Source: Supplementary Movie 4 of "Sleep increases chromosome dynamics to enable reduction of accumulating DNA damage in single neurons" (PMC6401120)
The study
The authors film fluorescent chromosome markers in single cells of live zebrafish larvae and ask how chromosome movement relates to time of day, sleep and wakefulness, neuronal activity and DNA double-strand breaks.

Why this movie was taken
It is the representative night recording of a single telencephalic neuron; a separate movie shows a day cell. Larvae are 6 days old, mounted in agarose and paralysed; night imaging was at about ZT18 (14 h light/10 h dark cycle). The line is most likely tg(HuC:Gal4)/tg(uas:EGFP-Terfa), with no treatment mentioned. Green puncta are EGFP-Terfa, a telomere marker in the nucleus. The solid green spheres appear to be the positions detected by the tracking software; coloured lines are tracks, coded by time from blue (early) to red (late). Single panel, labelled "Night". Confocal z-stacks (30 planes, 50 cycles); printed clock runs from 0 to about 9 min 23 s. Scale bar 1 µm.

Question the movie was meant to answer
How do individual telomere-marked chromosome sites move within one neuronal nucleus during the night, and how far does each one range?

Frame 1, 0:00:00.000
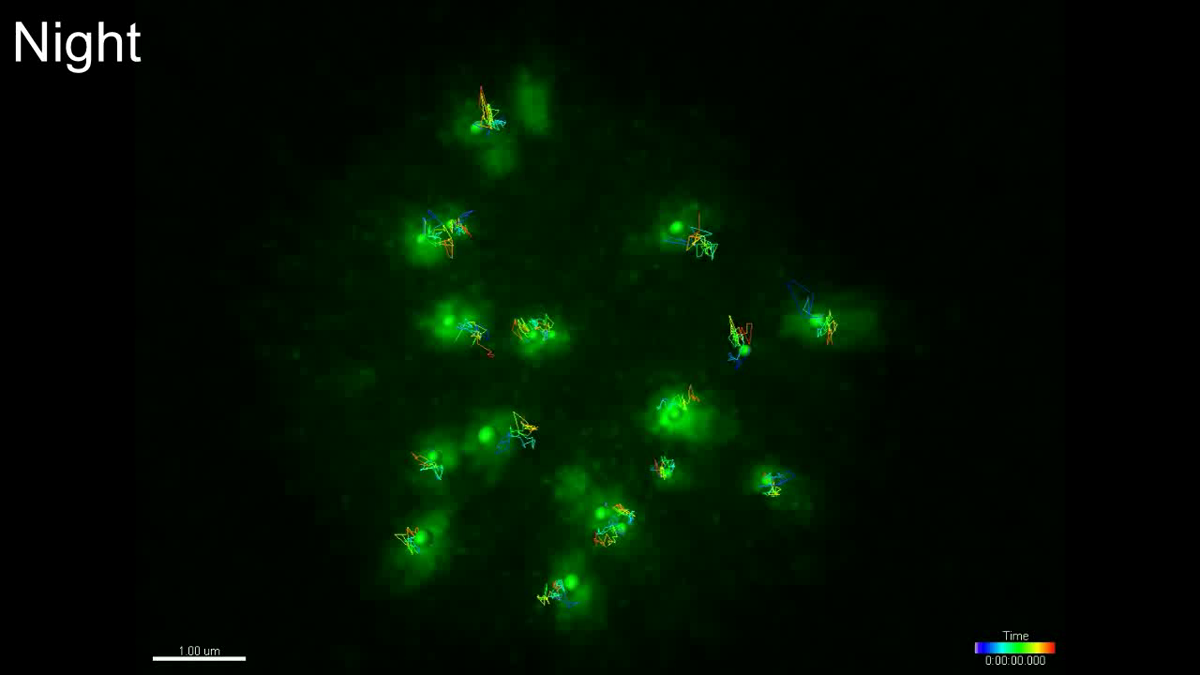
This is the nucleus of one telencephalic neuron, probably postmitotic given the likely HuC driver. EGFP-Terfa, the fish counterpart of the shelterin protein TRF2, binds telomeric repeats and so marks chromosome ends. Diploid zebrafish have 50 chromosomes and about 100 telomeres, yet only about eighteen sites are tracked here, and a couple of visible foci carry no marker, so some foci probably contain several clustered ends while others are too dim or unresolved.

In interphase nuclei generally, telomeres jiggle through thermal and ATP-dependent forces, held back by their own chromatin fibre, crowded neighbours and attachments to lamina or other nuclear structures. The recording asks how far each end ranges at night, when larvae usually sleep, although sleep in this paralysed fish cannot be judged from the image.

At time zero the foci are scattered over roughly 5 µm, with no single cluster and dim, diffuse signal between them, probably unbound protein plus out-of-focus light. The inner left-centre site already holds two markers about 0.2 µm apart. The tracks are already drawn, previewing the next nine minutes: each end folds back over a patch of about 0.25–0.8 µm, some compact, the far-right one most extended, and none crosses the nucleus. Their early-to-late directions differ, arguing against simple whole-nucleus drift. Several starting positions sit off their tracks, probably because the overlay leaves out the stretch around the displayed time. This fits locally confined motion; whether it is unusually large needs the day cell.

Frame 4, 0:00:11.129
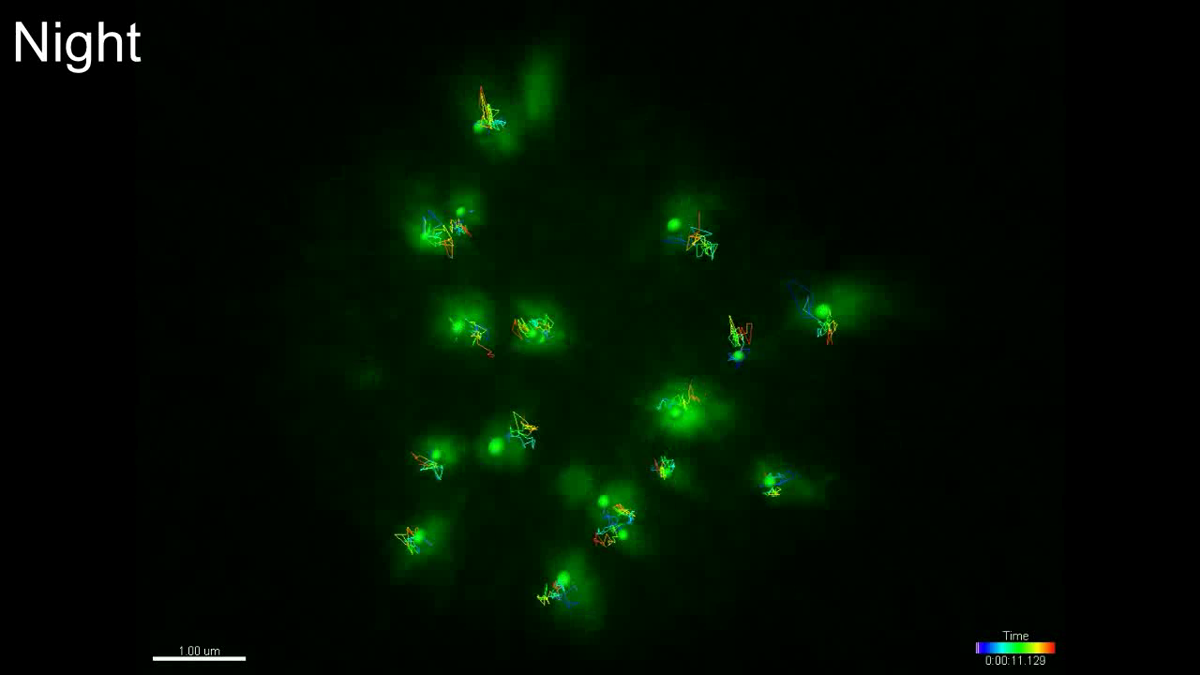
Over this first 11-second time step, the telomeres jiggle individually rather than shifting as one nucleus. Most tracked ends move less than about 0.1 µm, while a few step roughly 0.12–0.17 µm in different directions. Because some barely move while others step, whole-nucleus translation or rotation cannot explain the pattern, although the smallest shifts may be localisation error.

The two close pairs are the most informative. In the upper-left pair, one telomere steps away while its partner stays nearly still, widening the gap from about 0.35 to 0.46 µm. The lower pair opens from about 0.25 to 0.4 µm as its members move in opposite directions. These pairs are therefore separate ends without a rigid link, each probably driven by local thermal and ATP-dependent fluctuations of its own chromatin. Partial separation in depth could alter these projected distances.

All ends stay in their neighbourhoods, as expected if chromatin holds them, but one step cannot show confinement. It also cannot link this motion to night or sleep.

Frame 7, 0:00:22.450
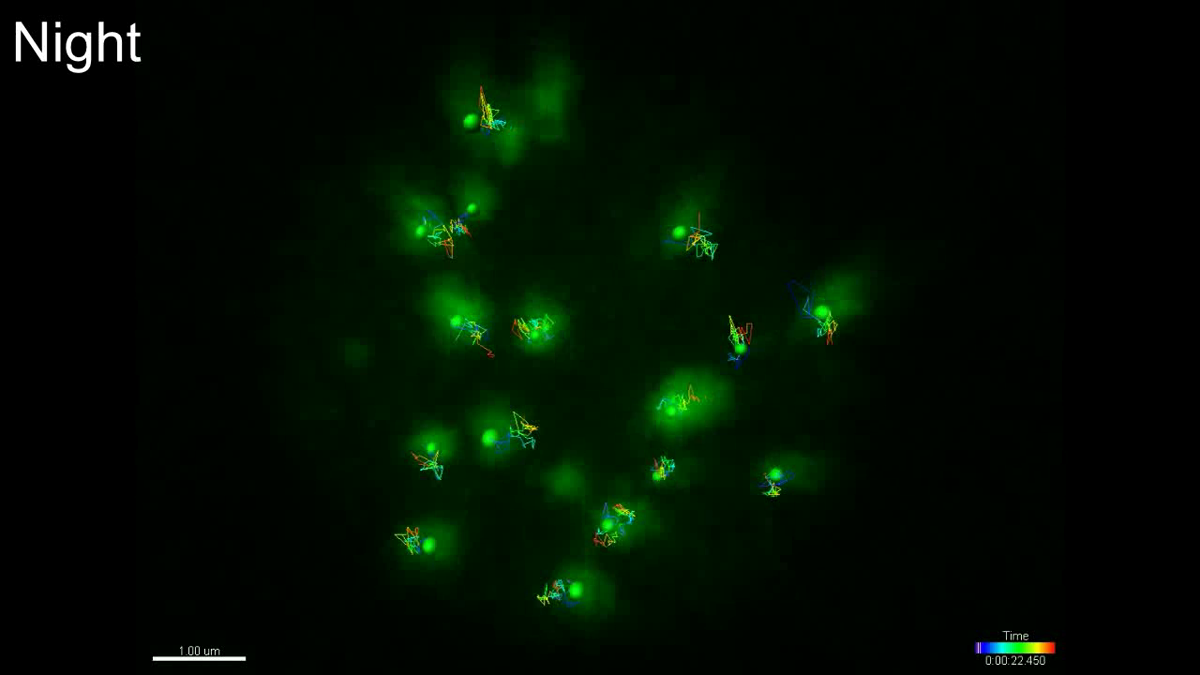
The chromosome ends keep moving independently, in local steps of mostly 0.05–0.15 µm, as expected if each responds to forces on its own stretch of chromatin. The lowest telomere takes one of the larger steps, about 0.2 µm, while the far-right one barely shifts. Left-side ends move in differing directions, so a common nuclear drift still does not explain the pattern.

The two pairs now behave oppositely. The upper-left ends separate further, from about 0.46 to 0.6 µm, this time with both moving outward, which strengthens the case against a rigid link between them. The lower pair, about 0.4 µm apart a step ago, now shows a single marker lying between the two former positions. Those telomeres may have come close together or overlapped in depth, or the software may have missed one. This frame cannot show fusion or stable clustering; if two markers reappear, the association was at most brief.

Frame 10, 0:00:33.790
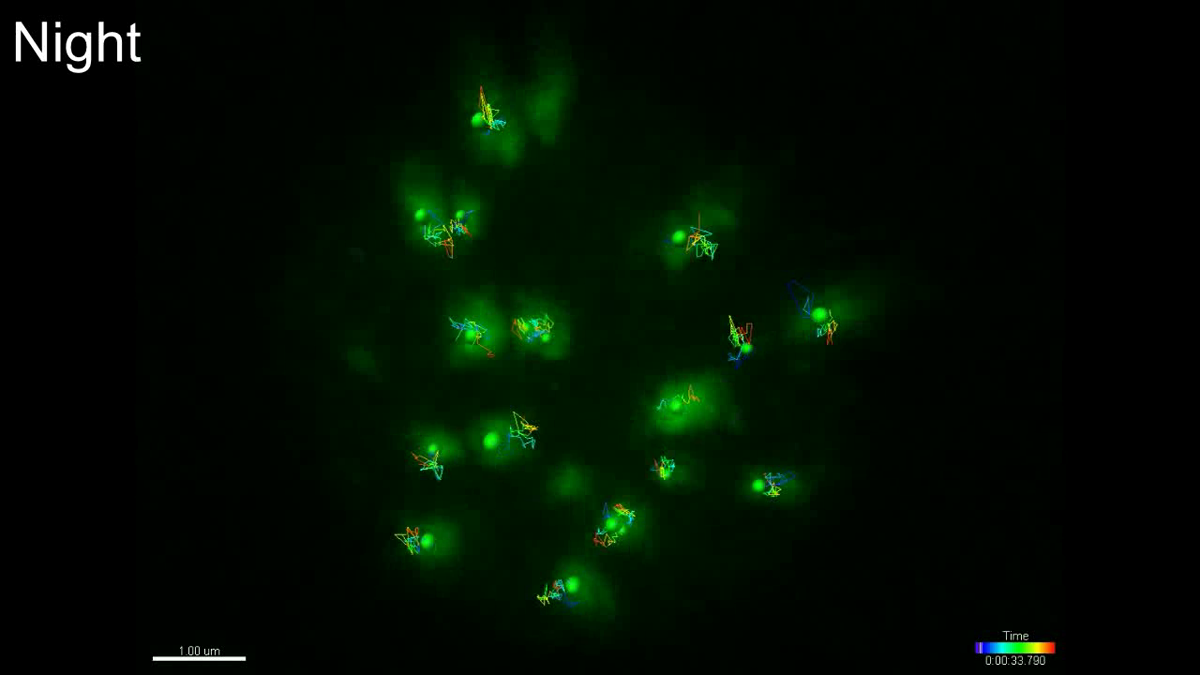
The chromosome ends keep fluctuating locally and unevenly: most move less than about 0.1 µm in this step, while two make jumps of roughly 0.2 µm. One jump is by the left-centre telomere, whose EGFP-Terfa signal shifts with its marker, so this is unlikely to be only a tracking error. The other is at the lower right edge, in a nearly opposite sideways direction. Close neighbours barely move, so each jump probably reflects thermal or ATP-dependent forces on that end's own chromatin.

The upper-left pair stops separating and closes from about 0.6 to 0.43 µm, near its spacing two steps ago. Its members move in different directions, so their earlier separation was a reversible excursion. Elastic pull from surrounding chromatin could cause such a return, but so could chance.

The lower pair remains unresolved, with one clear marker and at most a faint second beside it. It has now been close or overlapping for two time points, which still does not show a stable association.

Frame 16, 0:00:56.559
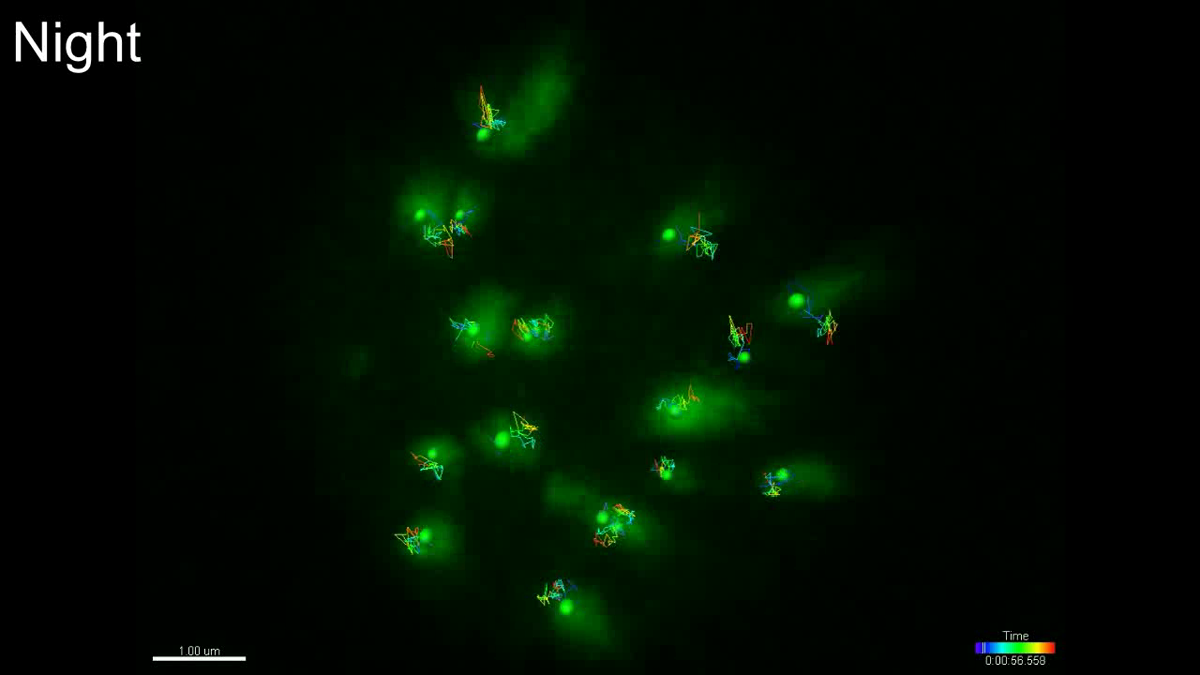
The chromosome ends become more uneven in how far they range: several stay within about 0.1 µm of where they were, while the far-right, lower-right and lowest telomeres shift about 0.25–0.3 µm. The far-right end takes two steps of nearly 0.2 µm, the first inward and the second mainly along the nuclear edge toward the topmost end, so it turns rather than running straight. The lower-right and lowest ends move outward, so simple drift, rotation or swelling cannot account for the pattern. The outward smearing of EGFP-Terfa haze probably reflects depth projection. Such excursions could come from ATP-dependent forces on looser chromatin, but chance also produces them.

The upper-left pair shows the opposite behaviour. Both members dip about 0.05–0.15 µm together, then return almost to their starting positions, still about 0.43 µm apart. This fits elastic restraint by surrounding chromatin, and the shared dip suggests their local environment can move as a unit even though earlier steps showed no rigid link.

The lower pair may be resolving again: a weaker second marker lies roughly 0.2 µm from the bright one, favouring close proximity over fusion.

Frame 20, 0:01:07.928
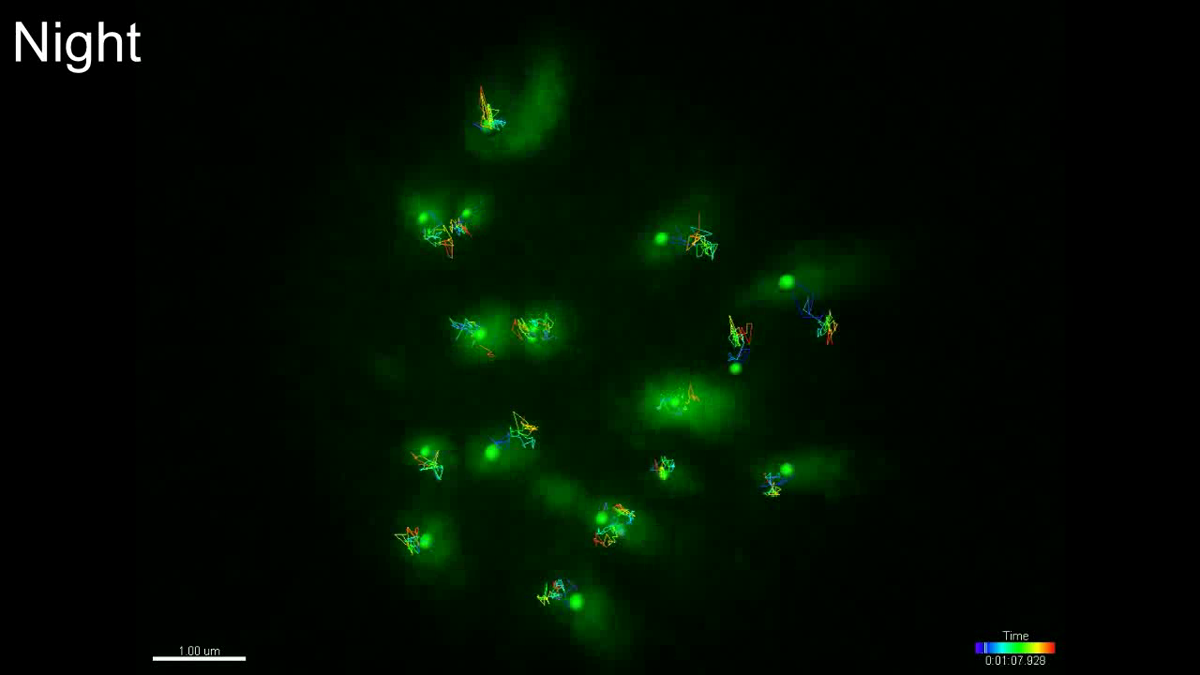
The chromosome ends keep moving unevenly, with the largest steps at the far right. The far-right telomere shifts another 0.2 µm or so, further from the patch where its later track is concentrated. Its nearest tracked neighbour steps about 0.15 µm the opposite way along the nucleus, widening their gap from roughly 0.8 to 1.1 µm, though that neighbour's marker sits on no visible EGFP-Terfa focus, so its position is less certain. The end left of centre moves nearly 0.2 µm, while several others stay within 0.1 µm. These opposing steps point to local chromatin forces, thermal or ATP-dependent, though some neighbouring ends share a sideways component that could reflect slight nuclear motion.

The far-right track has a long early stretch and a compact later portion, so this end probably is not held equally tightly throughout; chromatin may loosen or shift between neighbourhoods.

The lowest and topmost telomeres now partly reverse, consistent with restraint or chance. The upper-left pair stays about 0.45 µm apart, and the lower pair shows no clear change, so its close association remains unproven.

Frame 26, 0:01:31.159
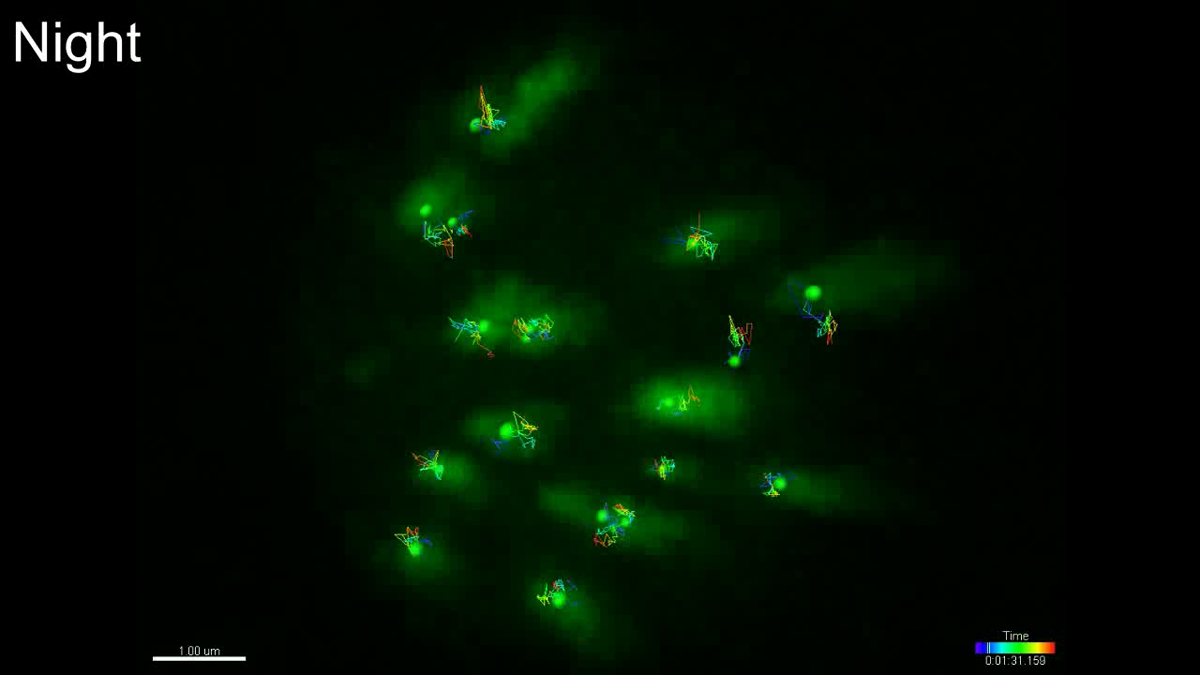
Several chromosome ends now settle into the neighbourhoods where their later tracks concentrate. The upper-right telomere travels about 0.35 µm in two steps of similar size and direction. The end left of centre covers nearly 0.3 µm, first sideways and then almost at right angles to that, so it changes course on the way. The far-right end barely moves, then reverses with a jump of about 0.3 µm, so its earlier excursion was not an escape. Chromatin probably lets these ends shift between patches and then restrains them, although chance can also produce such runs.

A slight rotation could add to the motion on the right and at the bottom, but it cannot explain the topmost and left-side ends, which move against it. The haze stretches around many ends together, so a shared shift in depth is possible.

The lower pair now shows two clear markers about 0.25 µm apart, near its starting gap, so the ends had not fused. The upper-left pair tightens from about 0.48 to 0.32 µm, mainly because its inner member moves toward its partner.

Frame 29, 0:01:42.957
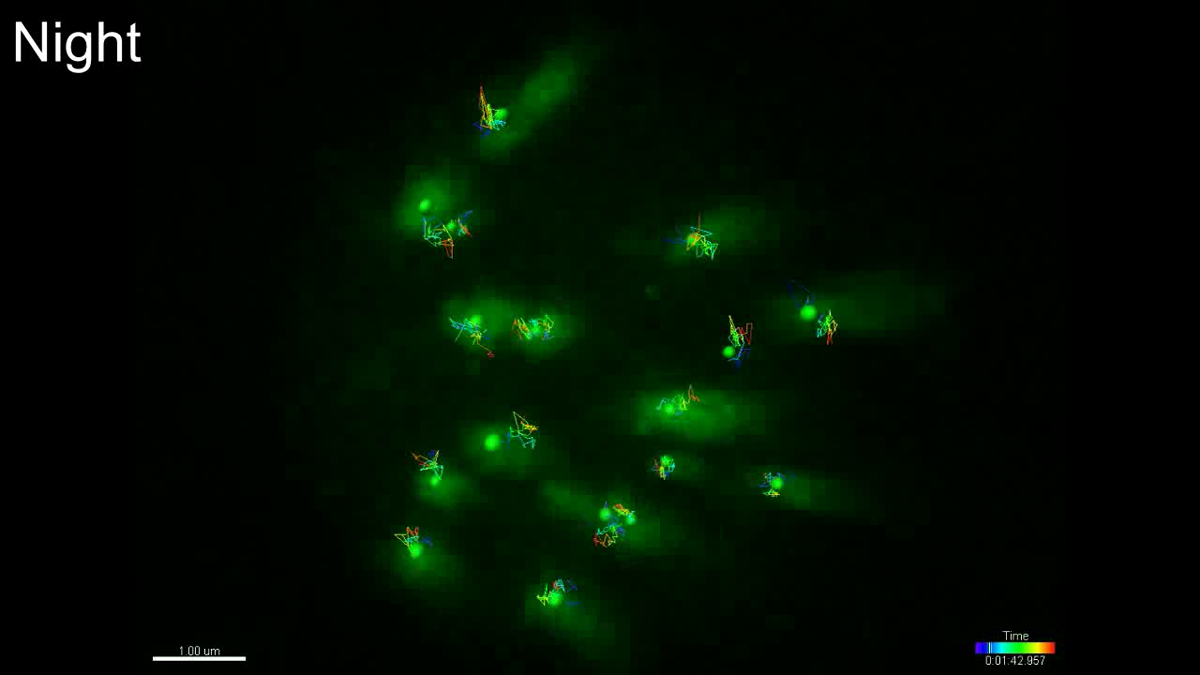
The chromosome ends continue to roam unevenly, with restraint showing in some places and not others. The far-right telomere takes another step of about 0.2 µm toward the patch where its later track concentrates. Its nearest neighbour moves about 0.1 µm the other way, reversing their earlier separation and narrowing the gap from about 1.1 to 0.95 µm. Elastic recoil of the surrounding chromatin could produce this return, as could chance.

The topmost telomere makes the largest step, about 0.3 µm, crossing its small territory in 12 seconds. One end left of centre instead moves about 0.2 µm away from its later track, with its EGFP-Terfa haze shifting the same way, so not every end has settled yet. Meanwhile the upper-right, lowest and lower-right ends barely move, so these jumps are probably local chromatin fluctuations, not nuclear drift.

The lower pair stays resolved about 0.28 µm apart, supporting two separate ends. The upper-left pair widens only slightly, which could be localisation error.

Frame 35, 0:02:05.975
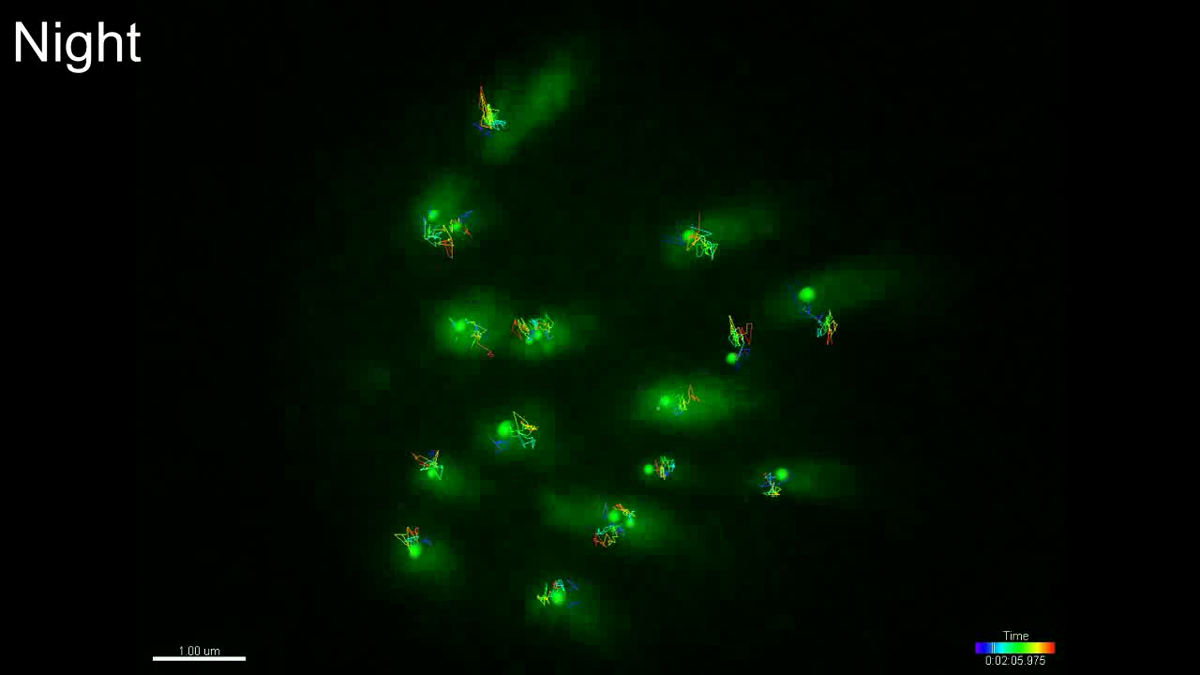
The chromosome ends keep wandering within limits, and the far-right telomere shows how loose those limits can be. It turns back and takes two steps, about 0.2 µm in all, away from the patch where its later track concentrates, and its EGFP-Terfa haze shifts with it. The return I described in the last two notes was therefore only temporary. The end left of centre does the opposite, recovering its earlier 0.2 µm departure in two steps. Fluctuating forces acting on flexible, tethered chromatin could produce both, though chance reversals would look similar.

The small, compactly tracked telomere below the central group moves about 0.2 µm to the edge of its territory, while the upper-right, lowest and lower-left ends finish nearly where they began, again arguing against common drift.

Both close pairs tighten, but differently. The upper-left gap halves to about 0.2 µm in the first step as mainly the outer member moves in, then reopens to about 0.3 µm. The lower gap narrows to about 0.2 µm in the last step, yet two markers remain distinguishable, so this is proximity, not fusion.

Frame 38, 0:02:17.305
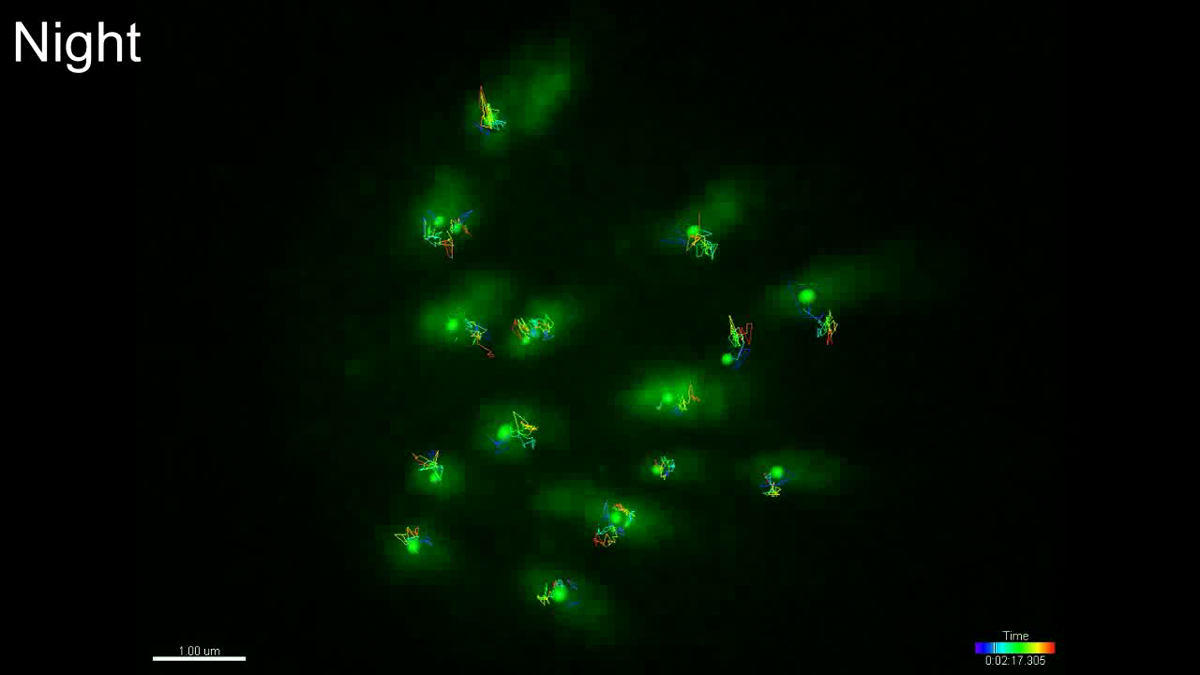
The chromosome ends make a quiet step, most moving less than about 0.1 µm, so the larger jumps come intermittently. The far-right telomere barely moves and stays about 0.4 µm from the patch where its later track concentrates. This is a pause in its excursion, not a recoil.

Restraint is clearer at the compactly tracked end below the central group, which comes back about 0.1 µm from the edge of its territory. The two neighbouring left-centre ends shift outward together by roughly 0.1 µm, keeping their spacing near 0.8 µm. Chromatin domains in other cells can move coherently over such distances, but one small shared step could be coincidence.

The upper-left gap closes again, from about 0.3 to 0.2 µm, as before through the outer member. The lower pair shows only one clear marker, so its ends may overlap or one may be undetected; earlier reappearance of two markers argues against assuming fusion.

